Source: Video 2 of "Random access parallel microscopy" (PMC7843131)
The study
The authors build a bright-field microscope with no moving parts, in which LEDs light samples one at a time, a simple lens sits above each sample, and a parabolic mirror sends every image to one camera. They test it on cardiac cell cultures and on C. elegans.

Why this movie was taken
It compares two illumination colours in the 96-well set-up (single-element lenses, 6 mm diameter, 72 mm focal length). The worms are C. elegans swimming in liquid M9 buffer under a coverslip; the plate experiment used wild type and the mitochondrial mutant nuo-6(qm200), but the strain in each well shown is not stated. Layout: three columns, labelled well D9, well F11 and well C10; top row red LED, bottom row blue LED, same wells. Images are greyscale transmitted light with no fluorescent marker. For a related figure, red and blue frames were taken 8.3 ms apart, at 7.5 frames per second per colour; the timing of this movie is not stated. No clock or scale bar.

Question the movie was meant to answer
How do images of the same well compare under red and blue light, and is the comparison alike across wells and objects?

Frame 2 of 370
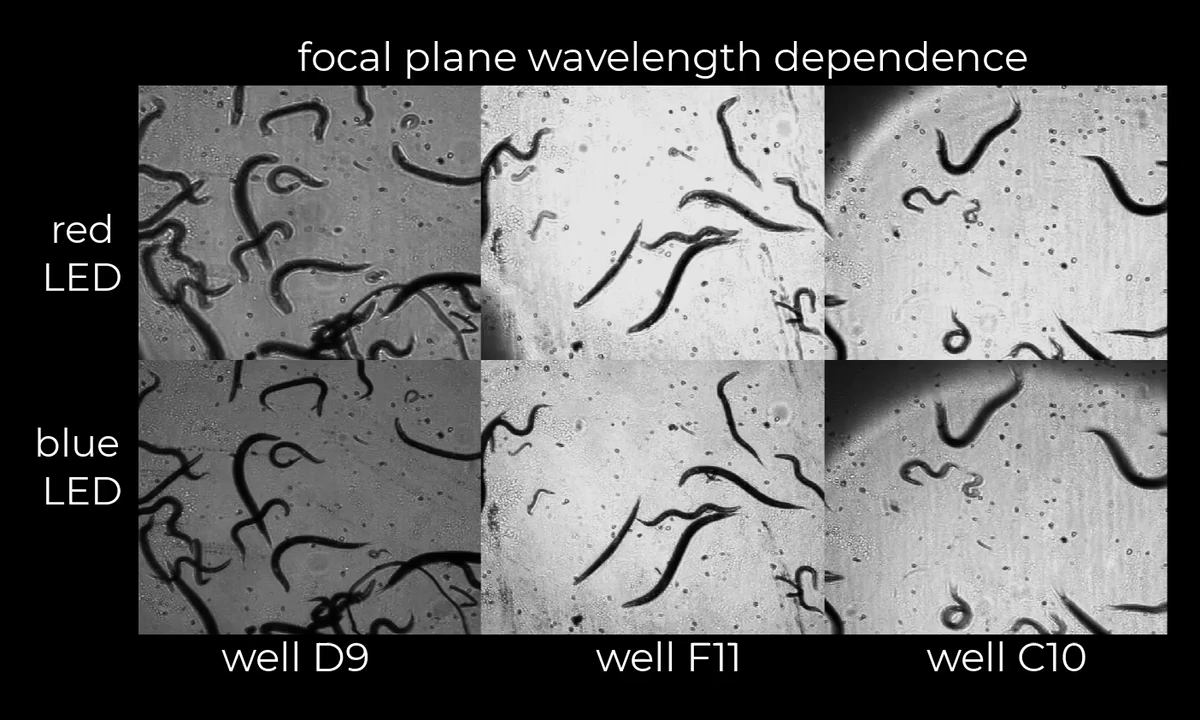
The system is a set of small populations of C. elegans swimming in buffer. Each worm is a fluid-pressurised tube bent by dorsal and ventral body-wall muscle. Cholinergic motor neurons contract one side while GABAergic neurons relax the other, and stretch feedback helps carry the bend from head to tail. In liquid, wild-type adults typically beat between C-shapes one to two times per second. That costs ATP, so the complex I mutant nuo-6 is a natural test, though strain is not given here.

This frame catches mixed ages: thick animals, probably adults, whose bodies (gut granules, fat and eggs) scatter and absorb light, and slender, paler larvae. Postures range from C- and U-bends to S-curves, nearly straight bodies and tight loops, as expected if animals are bending out of phase, but one frame cannot show beat rate. Worms in D9 overlap in tangles; those in C10 are sparser.

The test is whether colour changes how these bodies read. Postures match closely between rows, so differences in outline are mostly focus, not behaviour: under blue, larvae in F11 look crisper, while worms in C10 blur. Blue light can drive LITE-1-dependent avoidance, but interleaved exposures would affect both rows alike.

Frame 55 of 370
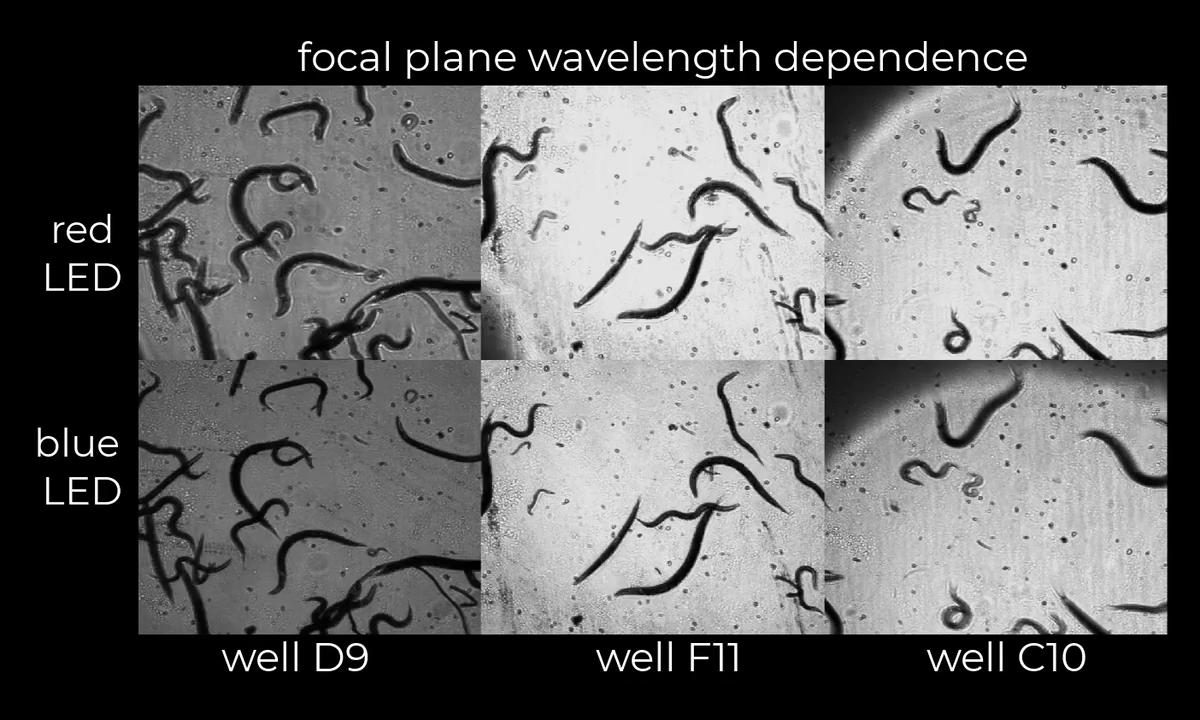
The adults are swimming, but this interval catches only one small step of a stroke. Every worm stays in a single unchanging pose through almost all of it and shifts only in the last frame, so the long stillness is held playback and the two postures are successive exposures. In F11, one adult goes from a shallow curve to a hook at one end, and its neighbour turns an elongated S into a shallower curve with its blunter end swinging round. Muscle along one side has probably shortened while the opposite side relaxed. In D9 a central adult curls further over a small looped worm; in C10 the adult at the edge begins to lift and turn its tip.

The nearly straight worm and slender animals in F11, and the looped and coiled animals in C10, look almost the same in both poses. One step is too short to call them inactive: a worm near the end of a bend, or a slow one, would also look fixed. Wild-type worms do alternate swimming with quiescence lasting minutes (PMC2834598), but nothing here tests that.

The worms that kept their shape show the same colour-dependent sharpness as before, supporting focus rather than behaviour.

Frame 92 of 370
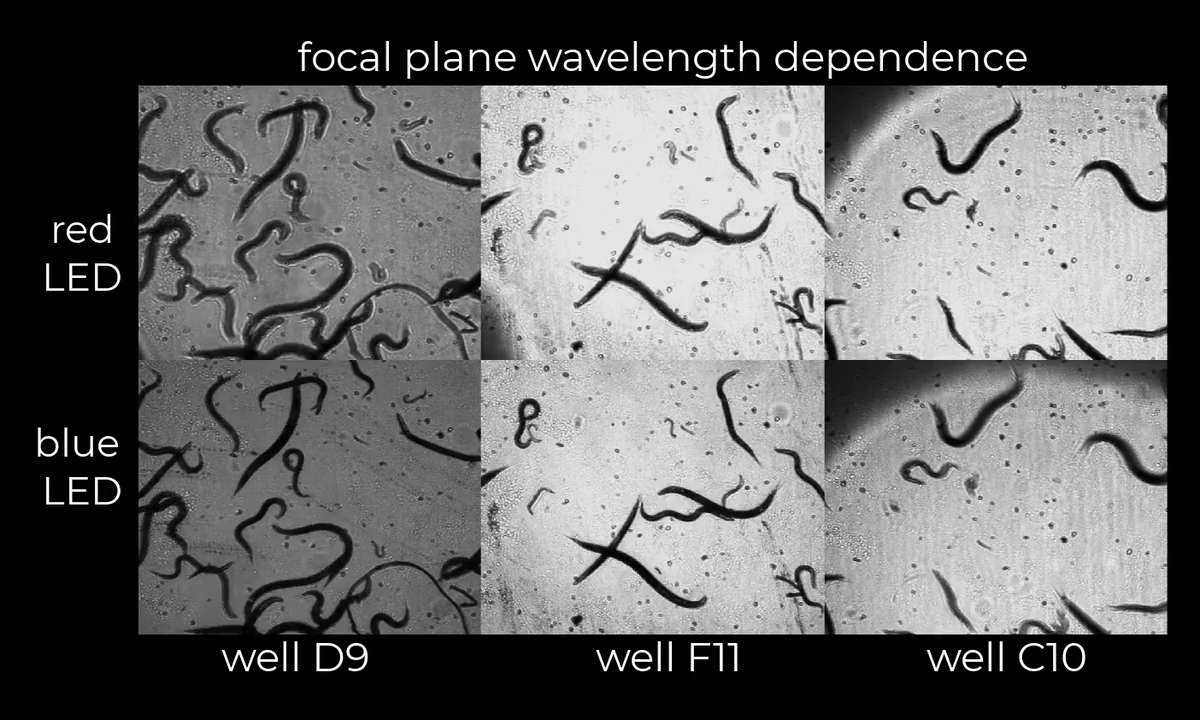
The active adults are now clearly swimming, and their bends travel along the body. In F11 the lower adult first curls its blunter end; the curve then moves to mid-body and on toward the tapered end while the blunter end is already reversing. If the taper is the tail, this is head-to-tail propagation, as expected when each segment's muscle follows the one ahead. It folds into a deep C or hook, turning through about 180 degrees, three times, with only shallow bows the other way, perhaps a turning bias. The deep bends fall some seven to nine distinct exposures apart, because every third movie frame repeats the last; without timing this gives no beat rate. The neighbouring adult also reverses its curve repeatedly and ends over the wavy slender worm.

A slender worm in F11 instead winds gradually into a figure-eight, suggesting sustained bending rather than beating, while a small larva beside it flexes back and forth. The ring-shaped worm low in C10 opens, re-coils and ends nearly straight. The edge adult in C10 turns its tip early and then holds that shape. The straight F11 worm, the V-shaped C10 adult and the hooked slender C10 worm barely change, now over many exposures.

Even swimming worms match between rows, so the paired exposures are short relative to a beat, leaving focus the likelier source of differences in sharpness.

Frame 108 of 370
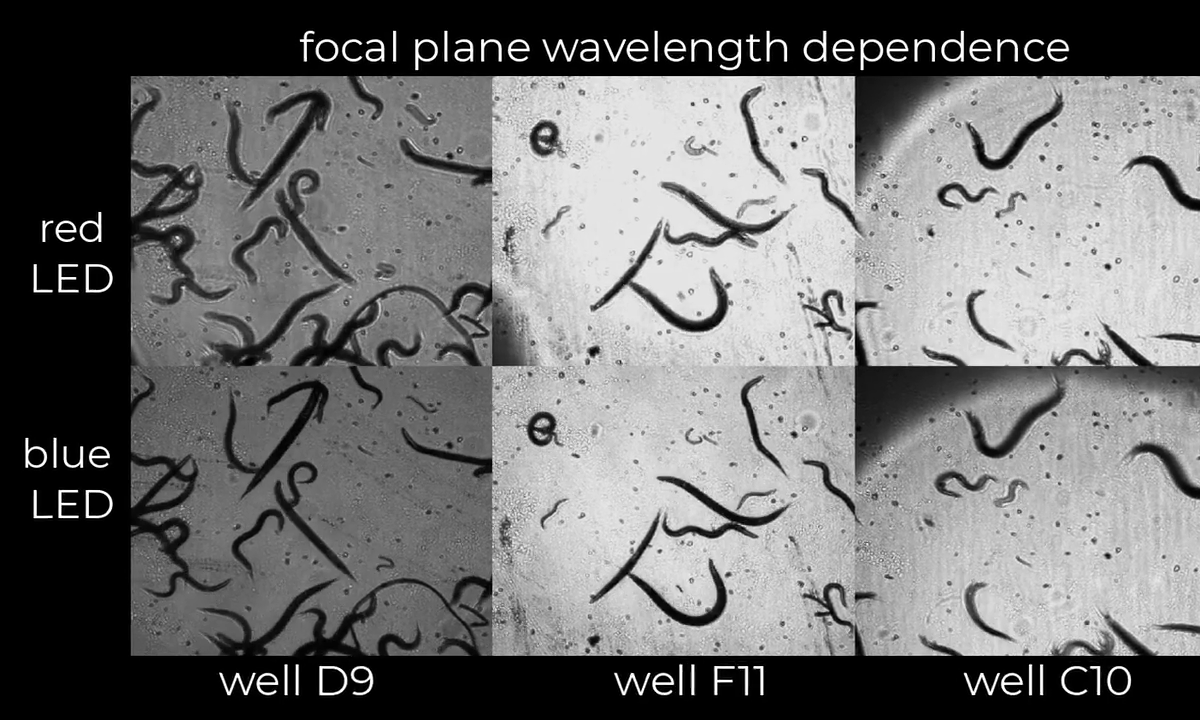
The lower F11 adult completes about one swimming cycle here: it folds into a deep hook, bows more gently the other way, then folds again on the first side, with about seven distinct exposures between deep bends. Its neighbour arches one way and then makes a comparable U the other way, so strong bending on both sides is possible. The lopsidedness I noted therefore belongs to that one animal, perhaps a dorsal-ventral difference in muscle drive or a turn.

The slender F11 worm closes from a figure-eight toward a single coil far more slowly, consistent with sustained contraction on one side. The pale larva beside it becomes caught in the closing loop and keeps flexing. In C10, the formerly ring-shaped worm straightens, hooks one end, relaxes and then bends along its body, while a compact larva beside the hooked slender worm unfolds into a wave, showing that some held postures are reversible. The hooked worm itself does not change.

The V-shaped C10 adult still does not bend, yet blurs under blue. Motion cannot explain that, which strengthens the focus explanation.

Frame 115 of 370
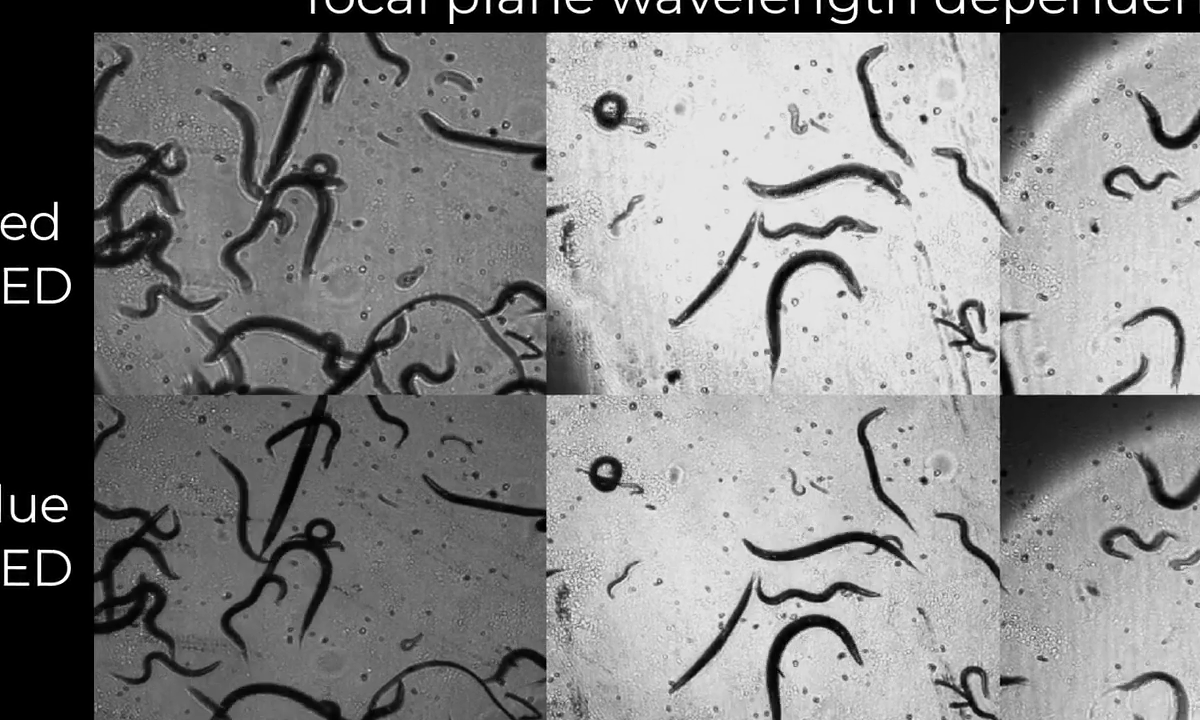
The swimming adults pass through about half a cycle, relaxing contracted muscle on one side of the body as the other side takes over. The lower F11 adult goes from a deep U through a shallow S to a strong arch the other way, turning through about 145 degrees where its earlier deep bends on the first side reached about 180. The S shows the new bend beginning at the blunter end before the old one had left the taper. This is its first deep bend on that side, after several shallow ones, so its lopsidedness was probably a temporary turning bias and not a lasting difference in muscle drive.

Its neighbour arches, then flattens. The D9 central adult folds from nearly straight into a hook, and the low C10 swimmer reverses its curve. The F11 coil closes into a tight ring; the thin, pale body projecting from it is the larva working its way out, while the coiled worm itself shows no loosening. The straight F11 worm and V-shaped C10 adult still hold their shapes; the apparent enlargement is zoom.

D9 bodies are thick and haloed under red but crisp under blue, whereas the C10 adult blurs under blue. This opposite pattern fits different focal heights between wells.

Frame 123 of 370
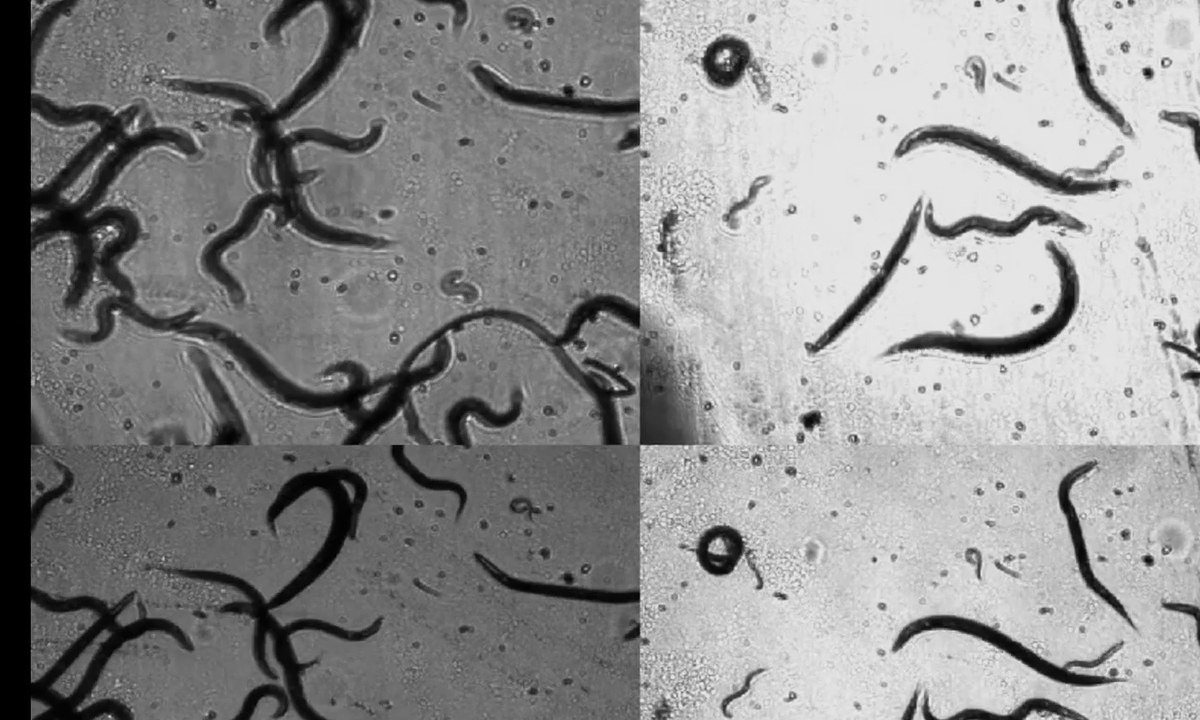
The active adults complete another reversal, and the bend can be followed along the body. The lower F11 adult begins in a deep arch. Its blunter end straightens and curls the opposite way, the middle follows an exposure or so later, and the tapered end still holds the old bend as the body becomes a J. If the fine taper is the tail, this is head-to-tail propagation again, as expected when each segment's motor neurons respond to stretch from the one ahead. Its neighbour goes from an arch to a deep U and then an S, its new curve also starting at one end.

In D9 the central adult folds from straight into a hook and the loop-tipped worm unwinds. The straight and wavy F11 worms stay fixed, and the slender worm stays tightly coiled beside the larva that was caught in it.

All animals freeze together at every third movie frame, so exposures are repeated in playback and beats must be counted in distinct exposures. D9 worms remain haloed under red and crisper under blue despite new postures, again favouring focus over motion.

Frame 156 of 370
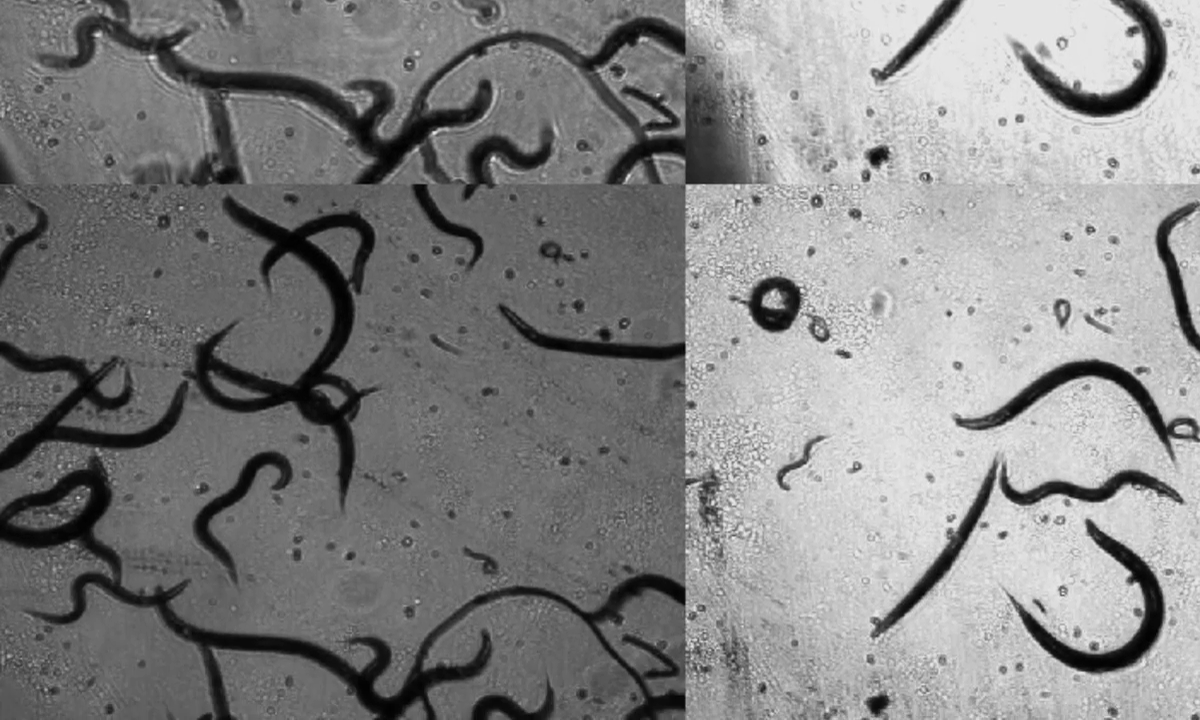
The swimming adults carry existing bends farther along their bodies early in this interval, then every animal stops together. The lower F11 adult's bend, first concentrated near its blunter end, spreads through the middle toward the taper and turns the J into an even U. Its neighbour's arch shifts from near one end to mid-body while that end begins curving the other way. Both fit muscle contraction passing from segment to segment. Two small F11 larvae also curl into loops, and the central D9 adult opens its hook into a broad C.

After that, no worm in view changes posture. Simultaneous arrest of active adults and larvae in separate wells points to a playback pause, not quiescence or fatigue, so this stretch says nothing about the viability of the still worms.

With postures matched, D9 bodies lose their red-light halos under blue and the F11 adults' edges look cleaner, so the same anatomy is being resolved differently, probably through wavelength-dependent focus.

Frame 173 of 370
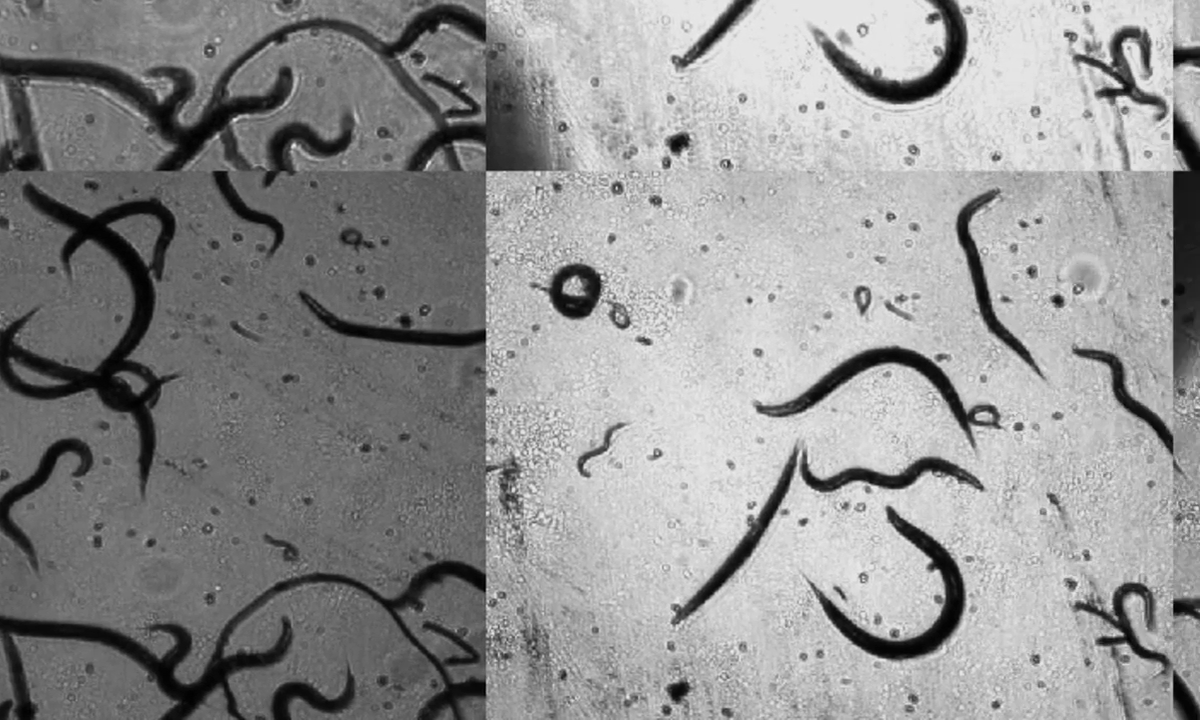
None of the worms changes posture here: the lower F11 adult keeps its U, its neighbour keeps its arch, and the D9 tangles stay fixed. Because swimmers and still worms stop together, playback is still held on one moment. It shows one phase of the muscle wave, and no pause in swimming.

The held pose helps orient the animals. The neighbouring F11 adult has a blunt, paler end and a finely tapered one. The paler end is probably the head, since the pharynx usually transmits more light than the granule-filled intestine, and the taper is probably the tail. The lower adult has a similar blunt-to-tapered form, which modestly supports my reading that its bends travel from head to tail.

The shifting view brings back the angular worm, the wavy worm and the tangle of slender animals along one side of F11. They barely changed shape while the adults beside them swam through several cycles, so they were inactive then. The present hold adds nothing about whether they were quiescent, stuck or dead.

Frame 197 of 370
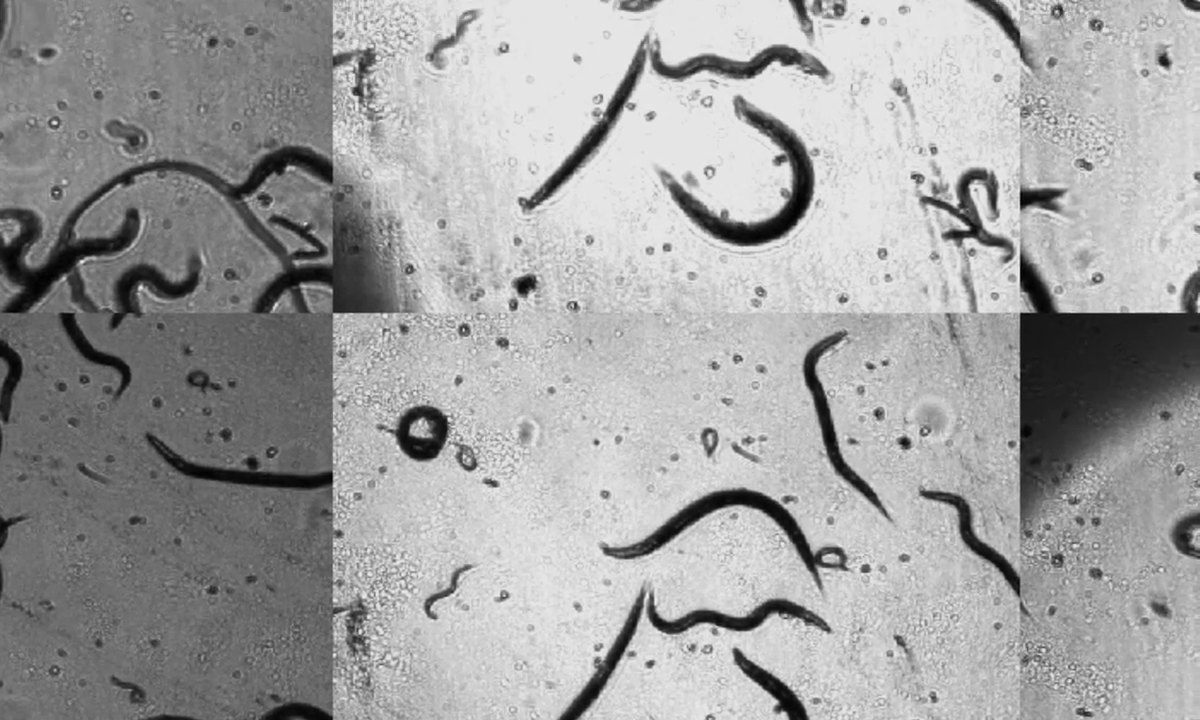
The worms still show no change of posture: the lower F11 adult keeps its U, its neighbour its arch, and the angular worm and slender tangle in F11 stay exactly as they were. Swimmers and inactive animals remain locked together, so playback is still held on one moment. The inactivity of the angular worm and tangle rests on the earlier stretch, and whether they are quiescent or dead stays open.

What the held moment does show is that body size affects how much anatomy survives each colour. The small wavy larva in F11 is a thin, sharply curved line under blue but a thicker, smeared wave under red. A tiny curved body in D9, probably a larva, swells into a haloed blob under red. The F11 adults keep a readable shape under both. A similar width of blur covers a larger share of a slender body than of a thick, granule-filled adult, so in these two wells defocus would probably hide larval bending first.

